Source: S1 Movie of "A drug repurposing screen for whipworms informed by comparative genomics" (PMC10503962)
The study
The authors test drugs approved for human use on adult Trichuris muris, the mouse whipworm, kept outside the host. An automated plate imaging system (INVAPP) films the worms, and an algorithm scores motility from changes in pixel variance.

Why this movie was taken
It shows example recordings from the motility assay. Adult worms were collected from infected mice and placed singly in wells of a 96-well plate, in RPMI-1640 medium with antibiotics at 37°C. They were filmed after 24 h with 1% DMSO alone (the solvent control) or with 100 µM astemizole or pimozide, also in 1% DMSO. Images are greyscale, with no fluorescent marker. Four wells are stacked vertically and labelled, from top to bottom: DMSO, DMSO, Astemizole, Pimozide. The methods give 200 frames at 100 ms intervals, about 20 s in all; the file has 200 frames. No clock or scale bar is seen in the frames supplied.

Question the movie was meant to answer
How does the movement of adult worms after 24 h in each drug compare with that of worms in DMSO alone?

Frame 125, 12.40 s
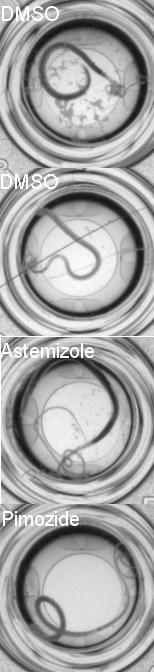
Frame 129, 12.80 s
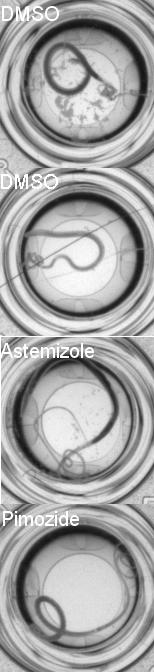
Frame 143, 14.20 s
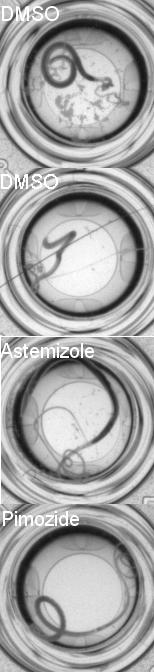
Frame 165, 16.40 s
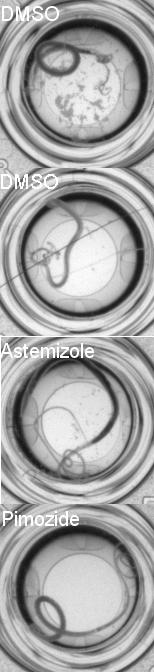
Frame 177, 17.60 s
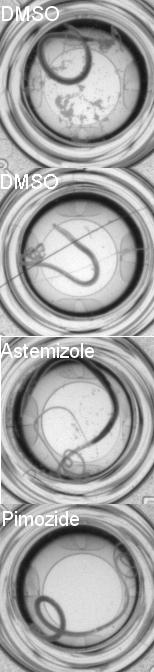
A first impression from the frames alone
The thin anterior extends, sweeps and refolds while the posterior coil is held. Seen in frames: by 14.2-14.7 s a fine strand leaves the knot and carries a second, separate cluster. The cluster spreads at 15.3 s, draws out at 15.9 s and becomes a small looped strand by 16.4 s; by about 17.2 s the strand has folded back. The coil barely changes from about 14.9 to 15.9 s, so towing by the posterior does not easily explain the sweep. Established: the anterior is the part threaded through host epithelium. Inference: it may have its own motor programme for searching or burrowing, with the proximal knot and distal cluster acting as separately controlled segments. Elastic recoil of slack is the main alternative.

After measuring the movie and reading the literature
Whipworm's thin front moves while rear is quiet
In one of two untreated (solvent-only) whipworms, the thread-like front swung and unfolded for about a second while the thick rear coil barely moved; its own muscles may be the cause but this was not tested, and front-only movement is already a standard grade in scoring these worms.

A whipworm has a thick rear and a long thread-like front that in life is threaded through host epithelium. In the first solvent-control well, most of the front is bunched into a knot beyond the thick body, and a fine strand with a second bunch hangs from it. Does that strand move itself, or is it dragged? The decisive test, an isolated front or a paralysed front on a moving rear, cannot be made here, so the cause stays untested.

The event itself is real. Frames are not repeated and the well does not drift. Between 14.4 and 14.8 s the distal bunch swings about 21 px, turning 56 degrees around the knot, while the knot shifts about 5 px. Between 14.8 and 15.7 s coil and knot creep at about 1 px per frame or less, yet the bunch opens and another loop opens beside the knot. Frame-to-frame change is 16.5 grey levels in the strand and 10 in the coil, against 2 for an immobile front. Then the knot is pulled up and the strand trails it, which is towing. Last, the knot-to-tip distance falls from 40 to 22 px, though tilting out of the plane could contribute.

A check over the whole movie weakens any claim of independence. Front activity usually rises and falls with the adjoining thick body, without delay (Spearman 0.62 in worm 1, 0.21 in worm 2). When body and junction were quiet, the front was clearly active in 9 of 25 intervals in worm 1 and 2 of 3 in worm 2, with rough masks. Two apparent repeats failed: the knot was moving at 7.7-8.0 s, and in the second worm the neck was moving from about 15.3 s. That leaves one clean event in one of two worms.

For this event, active bending is still the best reading (about 0.65), because simple towing does not give the sweep or the slow opening. Slack released inside the knot, or flow left by the tightening coil, may have helped: the sweep came just as tightening ended. A searching programme and separately controlled segments are not tested.

The source paper scores whole-worm motility and does not describe front movement; its montage stops at 8 s. Front-only movement is nevertheless known: it is a standard grade for adult T. muris and T. suis. What remains new is a frame-by-frame description of one event, which is a small addition.

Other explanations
(1) Tow by the posterior. FOR: zero-lag coupling, trailing in frames 158-168, moving attachments in both candidate repeats. AGAINST: cannot easily give 21.5 px of sweep from 5.4 px of knot travel, nor opening with a quiet knot, although knot rotation could act as a lever. About 0.08 as the whole cause; surely a part. (2) Elastic recoil or slow release of slack in the knot. FOR: sweep and refold each follow knot movement. AGAINST: slow opening over 0.9 s, later reversal. Friction-limited release is not excluded. About 0.17. (3) Residual fluid flow from coil tightening (coil area 957 to 791 px, frames 141-149). FOR: timing. AGAINST: no drifting particles in the variance maps, but the debris is stuck and a poor tracer; loops open on both sides of the knot. About 0.09. (4) Artefact: no support; about 0.01.

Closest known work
Nearest: PMC5010283 (opened), adult T. muris ex vivo: blinded motility grade 1 is 'very low motility (movement of the thin anterior part only)'. Same: species, stage, and front moving without the rest. Differs: a coarse viability grade, no kinematics. PMC3974671 (opened), T. suis: grade 1 is 'movement of the anterior part only'. PMC4261559 and PMC5734697, both opened: camera motility assays on T. muris, whole-worm scores in the passages read. PMC8976045 (opened): L1 larvae tunnel through cells, and live capture of invasion is left to future work. PMC7125116 and PMC9524059 (opened): nothing on anterior kinematics in the passages read. Left as new: only a frame-by-frame description of one event in one vigorous worm.

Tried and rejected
Repeat in worm 2, frames 152-158: withdrawn as clean, because the neck was moving. Repeat in worm 1, frames 78-81: withdrawn as clean, because the knot was moving. Whole-movie independence of front and rear: came out against, coupling at zero lag. Automatic tip tracking before frame 163: rejected, static debris joins the mask. Distal centroid at frame 162: labelling error. Rigid-fit Dice (0.83 for adjacent frames, 0.68 for frames 150-158): weak, masks include debris. Debris as flow tracer: stuck to the floor. Drugged wells as passive control: whole worm still. Separate control of knot and cluster: not resolvable.

